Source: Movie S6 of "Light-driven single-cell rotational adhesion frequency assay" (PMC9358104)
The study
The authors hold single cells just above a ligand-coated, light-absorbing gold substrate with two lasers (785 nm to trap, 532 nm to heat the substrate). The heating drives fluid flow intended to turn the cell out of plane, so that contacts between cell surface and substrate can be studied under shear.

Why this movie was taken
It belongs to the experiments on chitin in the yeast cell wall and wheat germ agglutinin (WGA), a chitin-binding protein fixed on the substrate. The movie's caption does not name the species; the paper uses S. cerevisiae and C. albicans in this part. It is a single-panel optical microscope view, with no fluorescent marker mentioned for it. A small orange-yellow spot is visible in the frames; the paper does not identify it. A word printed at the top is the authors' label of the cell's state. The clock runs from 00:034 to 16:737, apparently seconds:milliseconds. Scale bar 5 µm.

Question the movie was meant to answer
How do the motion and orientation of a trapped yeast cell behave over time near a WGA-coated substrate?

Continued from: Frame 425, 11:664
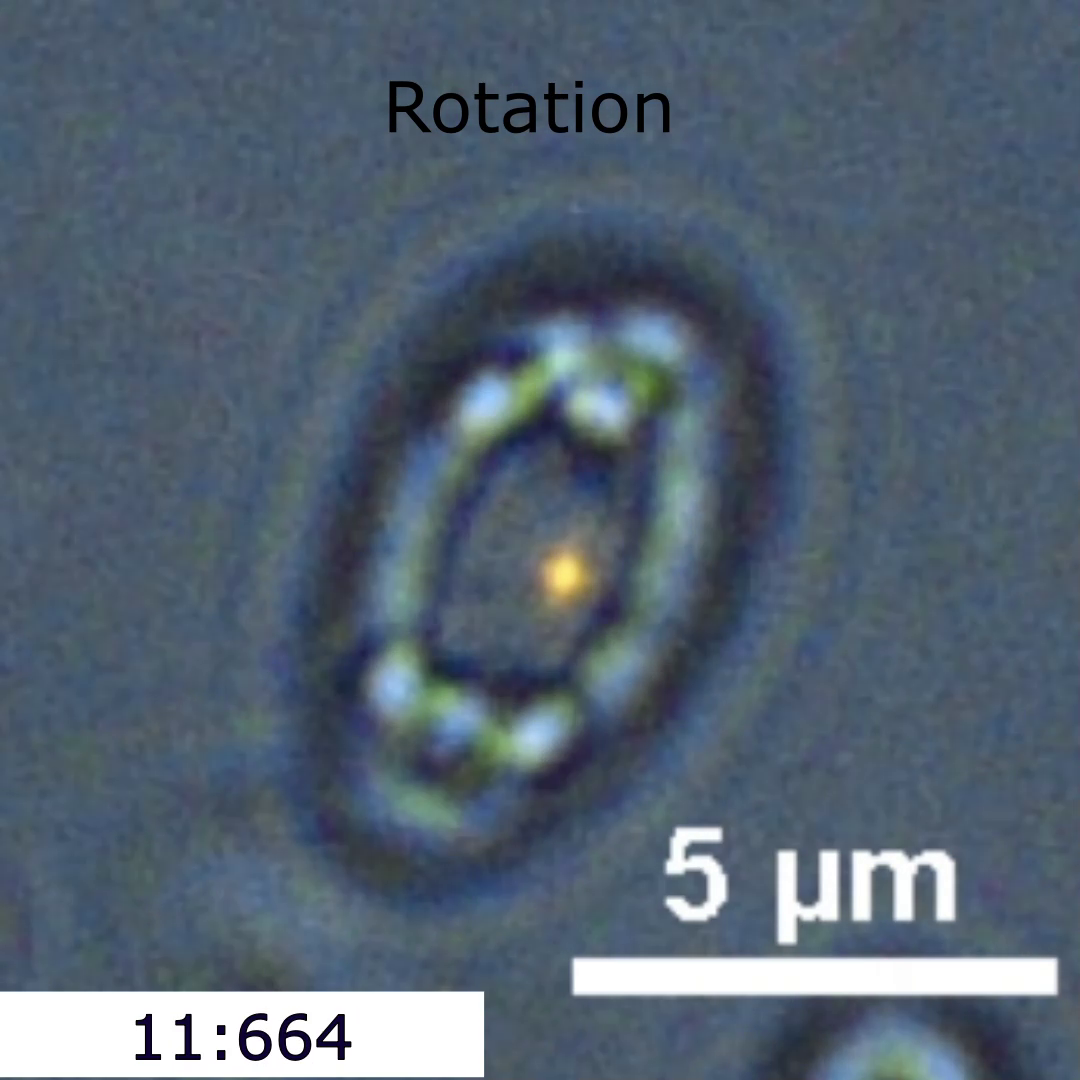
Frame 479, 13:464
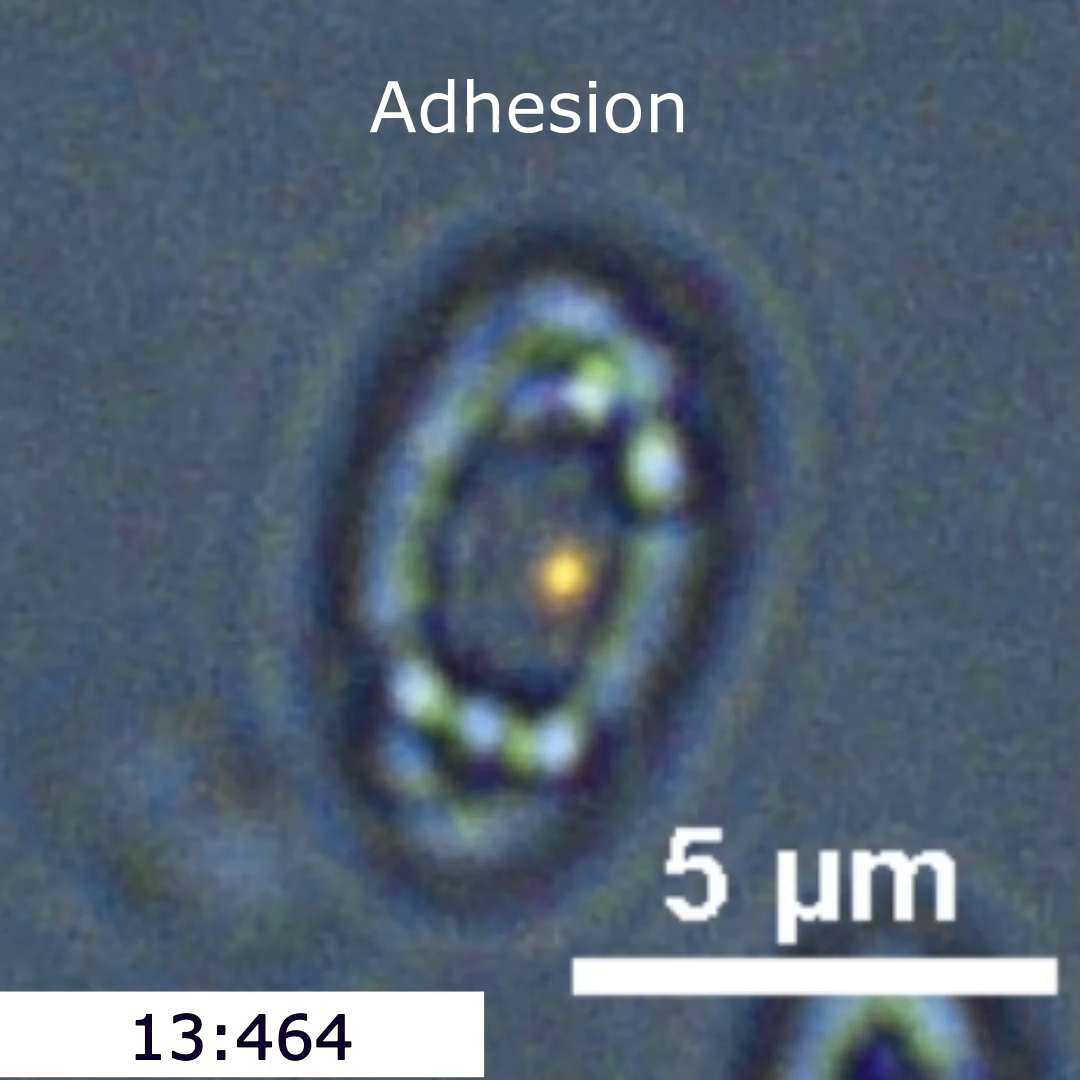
The cell completes a full turn and is caught a third time, in two steps. It first stops on the same face as in both earlier holds at about 12:43, as the label changes to "Adhesion". After about 0.3 s it slips forward by roughly 20° in the roll direction, and from about 12:85 it is held steadily on this neighbouring strip of wall to 13:464. During the turn, the granule on one flank dims by 11:962 while a bright one appears on the other, and the opposite end regroups from two granules into a row of three, so the whole cell rolls.

The step fits a tether that partly gives way and catches again: some WGA–chitin bonds may break under flow while others form on wall just behind, or a slack linkage may tighten. One fixed orientation favoured by the trap would not by itself explain two resting positions.

The cell still pivots about 5° in plane over the last 0.6 s as a rigid body, so its grip resists roll better than twisting. It came back to the earlier face by continuing round, not by rocking back. Locally exposed chitin there could rebind WGA on repeated turns.

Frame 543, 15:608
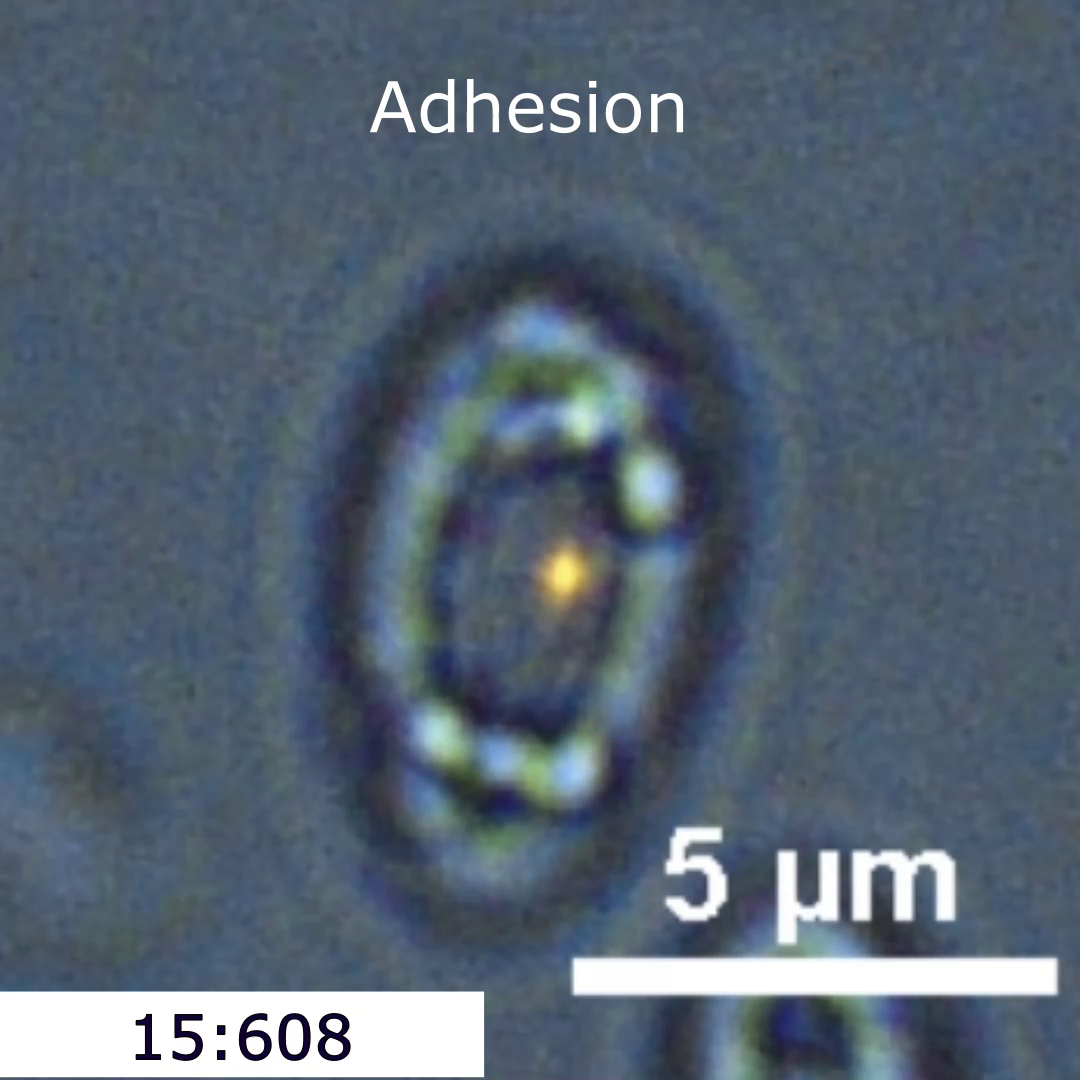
The cell lets go of the WGA at about 13:6 and rolls one more turn in the same direction. By 13:839 its large flank granule has blurred; by 14:168 a bright one stands on the opposite flank; by 14:528 the vacuole looks squarer and the granules at the other end have regrouped. The large granule re-emerges on its original flank from 14:904. The views on the way back do not reverse those on the way out, so this is a full roll, not rocking.

The fourth catch is weak. Near 15:2 the roll almost stops close to the face of the earlier holds and stays there for about 0.3 s, and the label changes to "Adhesion" at 15:311. From about 15:45 the cell is already turning again. At 15:608 it matches the second resting position of the third hold, about 20° farther on, but is passing through it, not held.

Slowing at the same face again fits one chitin-exposing wall patch meeting WGA once per turn, with perhaps only a few bonds formed this time. The third hold, about 1.3 s by its label, was also shorter than the first two. A trap-favoured orientation could recur too, but does not explain why the hold times vary so much.

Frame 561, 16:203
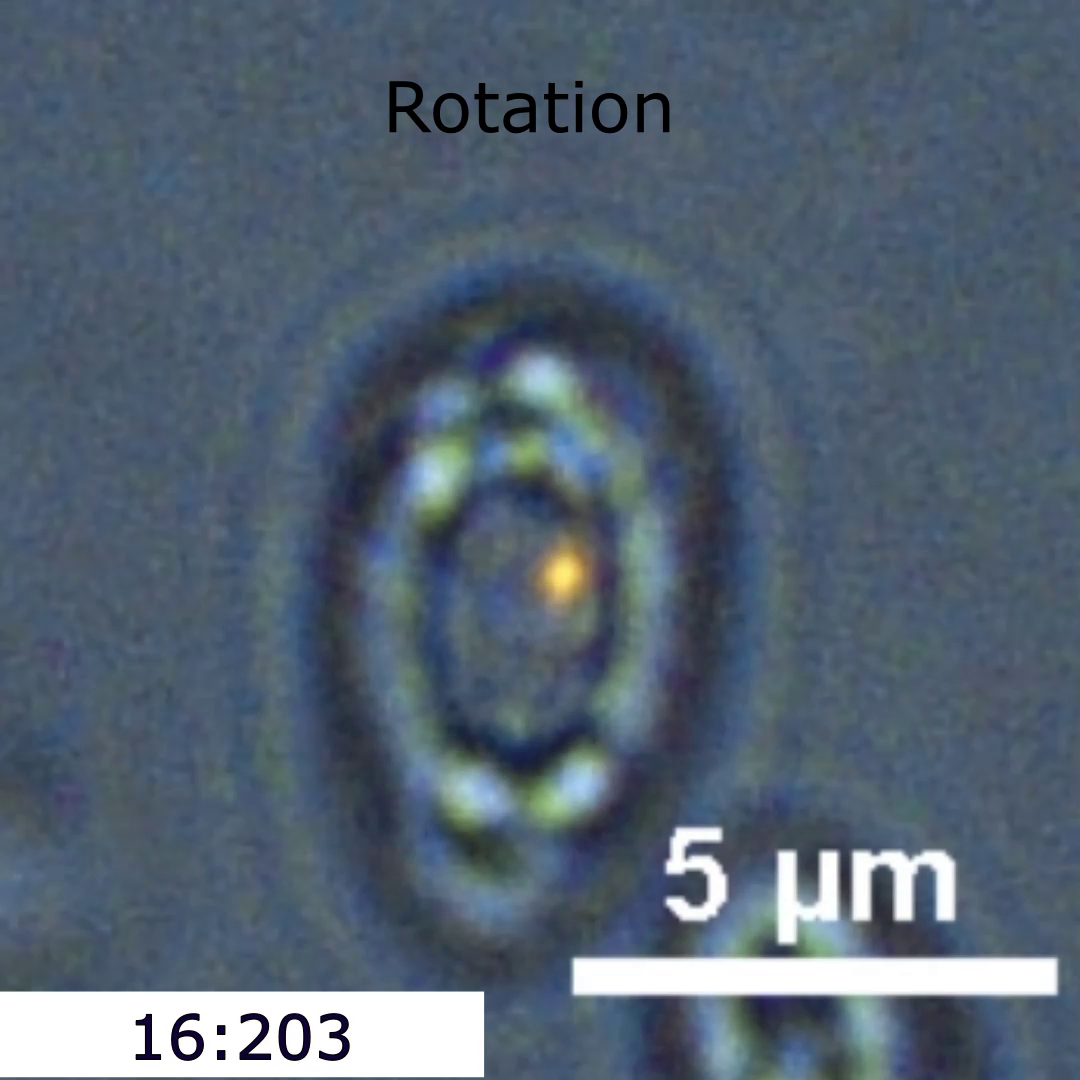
The cell rolls on from its fourth, weak catch, driven by flow now that the WGA-facing wall patch no longer holds it. It is already turning at 15:608; the label returns to "Rotation" by 15:671, when the large flank granule still stands out. That granule dims by 15:812 and is no longer distinct by 15:905, while a bright one settles on the opposite flank and persists. Faint material lies over the vacuole before clearing by 16:203, and granules at the other end regroup from a row of three into two. Over the interval the cell turns through about 130°, while its long axis shifts by only a few degrees.

Both flank granules are briefly visible at 15:812, so the second is probably a different granule, not the first carried across. The exit follows the same sequence of views as the three earlier releases, so the roll direction is the same each time. The labelled hold lasted only about 0.35 s, the shortest yet. Few WGA–chitin bonds may have formed, or they loaded too fast to be reinforced; four variable holds do not show which.

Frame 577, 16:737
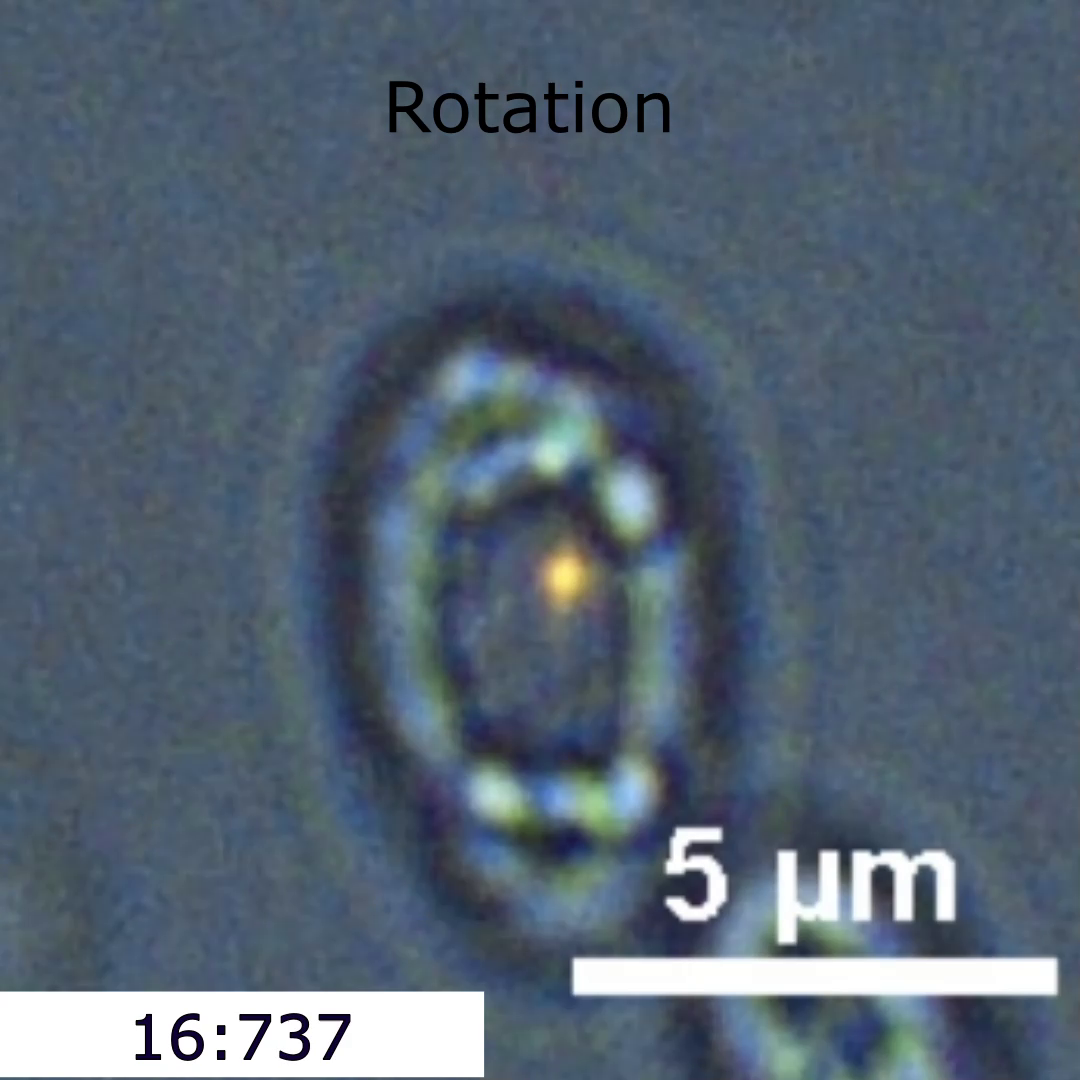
The cell keeps rolling freely, turning through about another 100° between 16:203 and 16:704, at a little over half a turn per second. The bright granule on the opposite flank persists to about 16:469, then fades, and the granules at the other end draw together. Its long axis also swings roughly 10° in the image plane. At 16:704 the cell is still about a third of a turn short of the face on which it was held before, so the WGA meets other wall there and does not stop it.

The last image, at 16:737, shows the large granule back on its original flank, but it appears to follow a skip in the recording: the cell's roll changes by over a third of a turn and the neighbouring cell also shifts abruptly within one frame. It suggests that the cell came round again to near the face held late in the third hold, without showing how fast or whether it slowed.

The movie ends before any fifth hold can be seen. The four earlier catches, all on one side of the wall and lasting from about 3 s down to 0.35 s, fit reversible, patch-dependent adhesion, though bonds themselves are not visible.

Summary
A non-motile yeast cell is rolled about its long axis by laser-driven flow, resisted by drag and by any bonds between wall chitin and the WGA beneath it. From the start it rolls steadily one way, one turn in about 1.5 s, and makes nearly three turns before 04:34 while its long axis drifts more slowly in the image plane. It then alternates between holds and further full turns, always in the same direction. The first labelled hold lasts about 2.1 s, with pivoting still allowed; the second, from 07:66, lasts about 3.2 s and nearly stops the pivoting too. In the third (about 1.3 s) the cell rests on the same face, then slips about 20° forward and is held again. The fourth (about 0.35 s) is only a brief stall. During holds the granules flanking the vacuole keep their arrangement; between holds they pass through the same sequence of views each turn while the cell's length barely changes. Clustered, weak, reversible chitin–lectin bonds at one wall patch would explain this stop-and-go behaviour.

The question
The movie answers well for motion and orientation. Out-of-plane roll is either near its full rate, about 0.55–0.7 turn per second, or almost zero, with sharp switches. Every hold begins on nearly the same face, one full turn after the last, which agrees with the authors' own title that adhesion happens at a specific orientation. In-plane orientation is less tightly coupled: the long axis drifts by roughly 110° overall, about half of it before 02:711, and during the first hold it reverses and turns about 13° between 05:309 and 05:920. The frames do not show the bonds themselves. A trap-favoured orientation remains possible, but the cell passes the same face at about 01:35 and 02:84 without slowing, hold times vary roughly tenfold, and the third hold has two resting positions. In the authors' continuous-rotation movie another yeast cell rolls cyclically with no visible hold. The last image follows an apparent skip in the recording, so the final return to the held side is not traced.

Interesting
1. The cell is caught repeatedly on one face, but not on every pass. This could mean locally exposed chitin, perhaps a bud scar, where WGA binds most in other work [PMC5610272], although no scar is visible. Confidence is high for the recurrence, moderate for adhesion as its cause, low for a scar. Stain chitin fluorescently, then compare WGA with a non-binding protein or add soluble chitin oligomers as competitor.

2. In the third hold the cell slips about 20° and is caught again. Bonds may break at one edge of a patch while others form behind it, or a tether may stretch. Confidence is high for the step, low for the mechanism. Vary WGA density and flow strength and count such steps.

3. The granules stay beside the vacuole's ends and recur in the same places every turn, so they are fixed in the cell over seconds. They may be lipid droplets gathered at the vacuole; in stationary-phase or nitrogen-starved yeast, vacuolar membrane domains engulf droplets [PMC5462540]. Or the large vacuole may simply pack granules there. Confidence is high for stability, low for identity. Label droplets and vacuole membrane. A neighbouring cell also drifts closer late in the movie and could alter the flow, so isolated cells should be tested too.

